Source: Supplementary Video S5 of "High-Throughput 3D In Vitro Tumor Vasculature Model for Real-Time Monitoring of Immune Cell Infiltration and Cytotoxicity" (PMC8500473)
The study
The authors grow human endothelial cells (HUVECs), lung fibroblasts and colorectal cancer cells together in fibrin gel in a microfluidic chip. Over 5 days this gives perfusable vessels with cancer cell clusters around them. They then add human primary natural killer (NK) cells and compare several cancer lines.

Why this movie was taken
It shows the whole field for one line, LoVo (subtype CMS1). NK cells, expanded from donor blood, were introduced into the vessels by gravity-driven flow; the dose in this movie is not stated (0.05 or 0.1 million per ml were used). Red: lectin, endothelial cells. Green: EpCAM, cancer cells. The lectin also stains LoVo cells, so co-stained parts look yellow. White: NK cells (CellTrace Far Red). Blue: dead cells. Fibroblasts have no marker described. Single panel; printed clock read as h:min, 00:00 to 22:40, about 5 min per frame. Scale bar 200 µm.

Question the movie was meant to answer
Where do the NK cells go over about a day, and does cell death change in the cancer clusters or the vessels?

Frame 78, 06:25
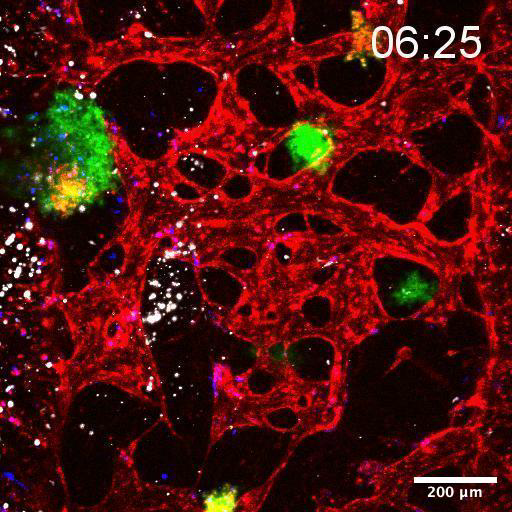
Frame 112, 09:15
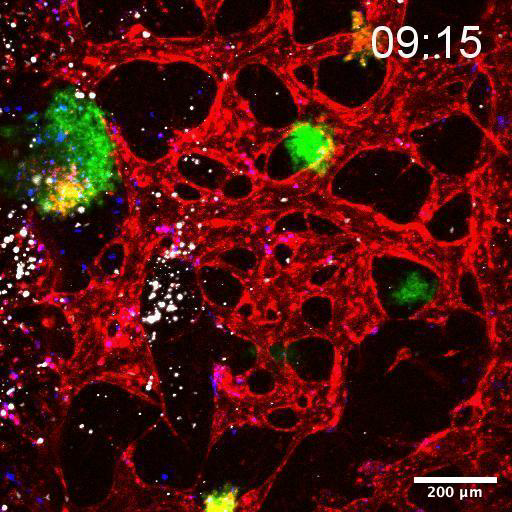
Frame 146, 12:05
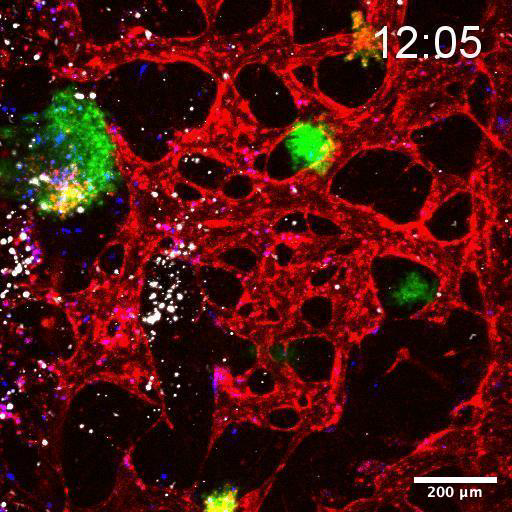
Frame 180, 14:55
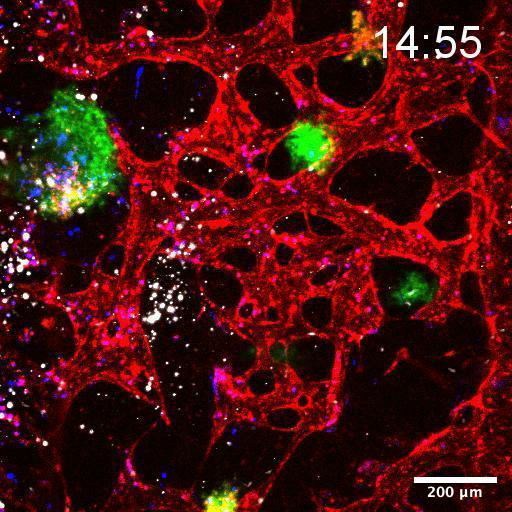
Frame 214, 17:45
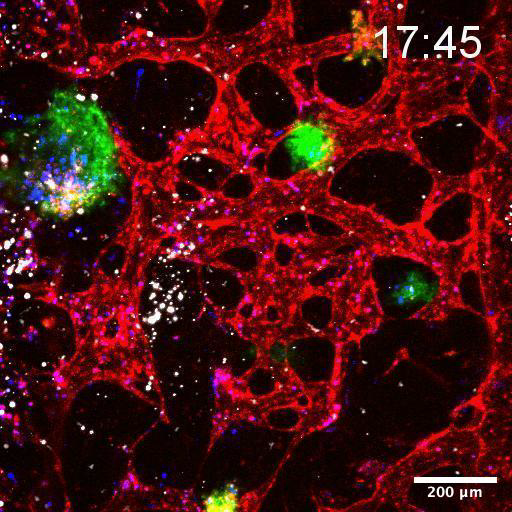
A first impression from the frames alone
A LoVo cluster survives more than two hours of one NK cell's crawling, then dies after several NK cells engage it. Seen: one NK cell crawls over the cluster at 04:35-06:55 and leaves without visible death. From 12:35 more arrive, and two meet at the margin at 14:25-14:35. Dead-cell signal starts there at 14:55-15:15, and many spots are present by 19:10. Known from other work: cytotoxic lymphocytes can kill by adding up sublethal hits from repeated or cooperating contacts. Inferred: LoVo death here may need accumulated hits or NK-NK cooperation rather than first contact. Alternatives are a single more cytotoxic NK cell, slow NK activation over hours in the gel, or the first cell passing at another depth. This is one cluster, so cooperation is a hypothesis.

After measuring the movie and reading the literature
An early killer-cell visit without tumour-cell death
In one tumour cluster a natural killer cell crawled about for over two hours with no visible cell death, and cells began to die only after several killer cells came about eight hours later, but this single case fits uneven killing by chance and does not show that hits add up or that killer cells must cooperate.

What is seen: in one LoVo cluster a single NK cell arrived at about 04:35, moved over it for some two and a half hours and left. The dead-cell measure stayed at zero to frame 180 and later reached 246 pixels. For about five hours no NK cell was detected there. From about 12:15 NK cells returned, two or three met at the lower-left margin at 14:20-14:50, and dead signal began there at about 14:55-15:00.

What cannot be tested: contact in depth, sublethal damage, and other LoVo clusters. The movies are z-projections, and S6 is only a crop of the same event.

The proposed meaning is not supported. If the early visit left damage that later counted, the cells that died should be those it touched. Three of six dead foci had no contact in that visit, and the foci were touched no more than random spots of the cluster (1.5 against 1.72 frames, p = 0.64). A need for several NK cells is weakened by two SW48 clusters in which death followed one visible NK cell within about 15 min and by one of six LoVo foci that looks like a single-NK kill. The LoVo case is less sure, as that NK blob may be two cells at frame 179.

Nor does the first visit need a special cause. It is 2.6 of about 22 NK-hours, and at a constant death rate the chance of no onset in it is 0.28-0.47. Visits without a death rise were 19 of 28 in SW48, 41 of 47 in HT29 and 8 of 9 in the LoVo movie (automatic).

Against my own reading: the whole exposure before the first onset is less likely to be death-free (0.14-0.04). Recent local NK contact was only weakly enriched at the foci, four of six in the past hour against 2.3 expected (p = 0.16), and one focus had none for over four hours. Dead signal also rises across the field late. So short-term adding of hits, slow activation or contact-independent death remain possible. The green dimming during the first visit is shared with other clusters and is not damage.

The paper already says that only some extravasated NK cells kill and plots NK number and LoVo death rising together. The nearest paper opened describes primary NK cells killing through multiple transient contacts or one 10-20 min contact. What is left is a single real, ordinary anecdote.

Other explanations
1. Hits from the early visit accumulate to death 8 h later, 4%. For: order of events. Against: 3 of 6 dead foci untouched in that visit, and foci touched no more than other spots (1.5 v 1.72 frames, p = 0.64); the gap is far above the 50 min decay interval in T cells. FasL accumulation is slower, so not fully excluded.
2. Short-term additive hits or NK-NK cooperation at 14:20-14:55, 13%. For: 2-3 NK cells at 1 of 6 foci, the first, just before death; the shortage of onsets before it (0.14-0.04). Against: 2 SW48 single-NK cases and 1 probable LoVo one. Co-attraction would look the same.
3. First cell at another depth, 20% as a contributor (overlaps the best explanation). For: z-projection. Against: it turned repeatedly within the outline for over 2 h.
4. Late death across the field, not caused by local contact, 15%. For: vessel blue-dominant area rises from 1,657 to 6,843 px and the rest from 518 to 2,835 px; weak local enrichment, 4 of 6, p = 0.16. Against: no dead pixel in this cluster for 15 h, then onset during the NK meeting.
5. Slow NK activation in the gel: not separable from NK differences.

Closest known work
Nearest: PMC5216932 (passages opened), primary human NK cells on U-2 OS: slow FasL killing through transient, often multiple conjugations, against rapid granule killing by one 10-20 min conjugation; contacts without prompt death are not always futile. Same: harmless-looking contacts, later death. Differs: adherent cells, reporters, other target. Left as new: only one anecdote in LoVo in a vascularised 3D gel.
PMC8410835 (passages opened): additive T-cell hits, about 3 with intervals below 50 min; T cells, with reporters.
PMC1828617 (abstract): activated NK cells serially hit targets and most contacts lyse, which runs against many futile contacts.
PMC3464457 and PMC6650390: opened, passages uninformative; abstracts report NK heterogeneity and differences between individual NK cells in motility. PMC3945532, PMC7386628: abstracts only.

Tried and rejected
Green (EpCAM) falls from about 115 to 99 during the first visit and looked like sublethal damage; most clusters in S1, S3 and S5 dim over the same hours, so bleaching or an acquisition change.
Slower single-NK steps in the killing phase, 2.99 to 1.68 µm/min (26 and 14 steps): linking bias, no 3D; not claimed.
S6 as a repeat: same event.
Earlier wording that five of six foci had NK contact within 45 min was wrong: it is four of six within 45 min, five of six within 65 min.
Visit survey: static white debris, merged and vessel-overlapping clusters make it rough.

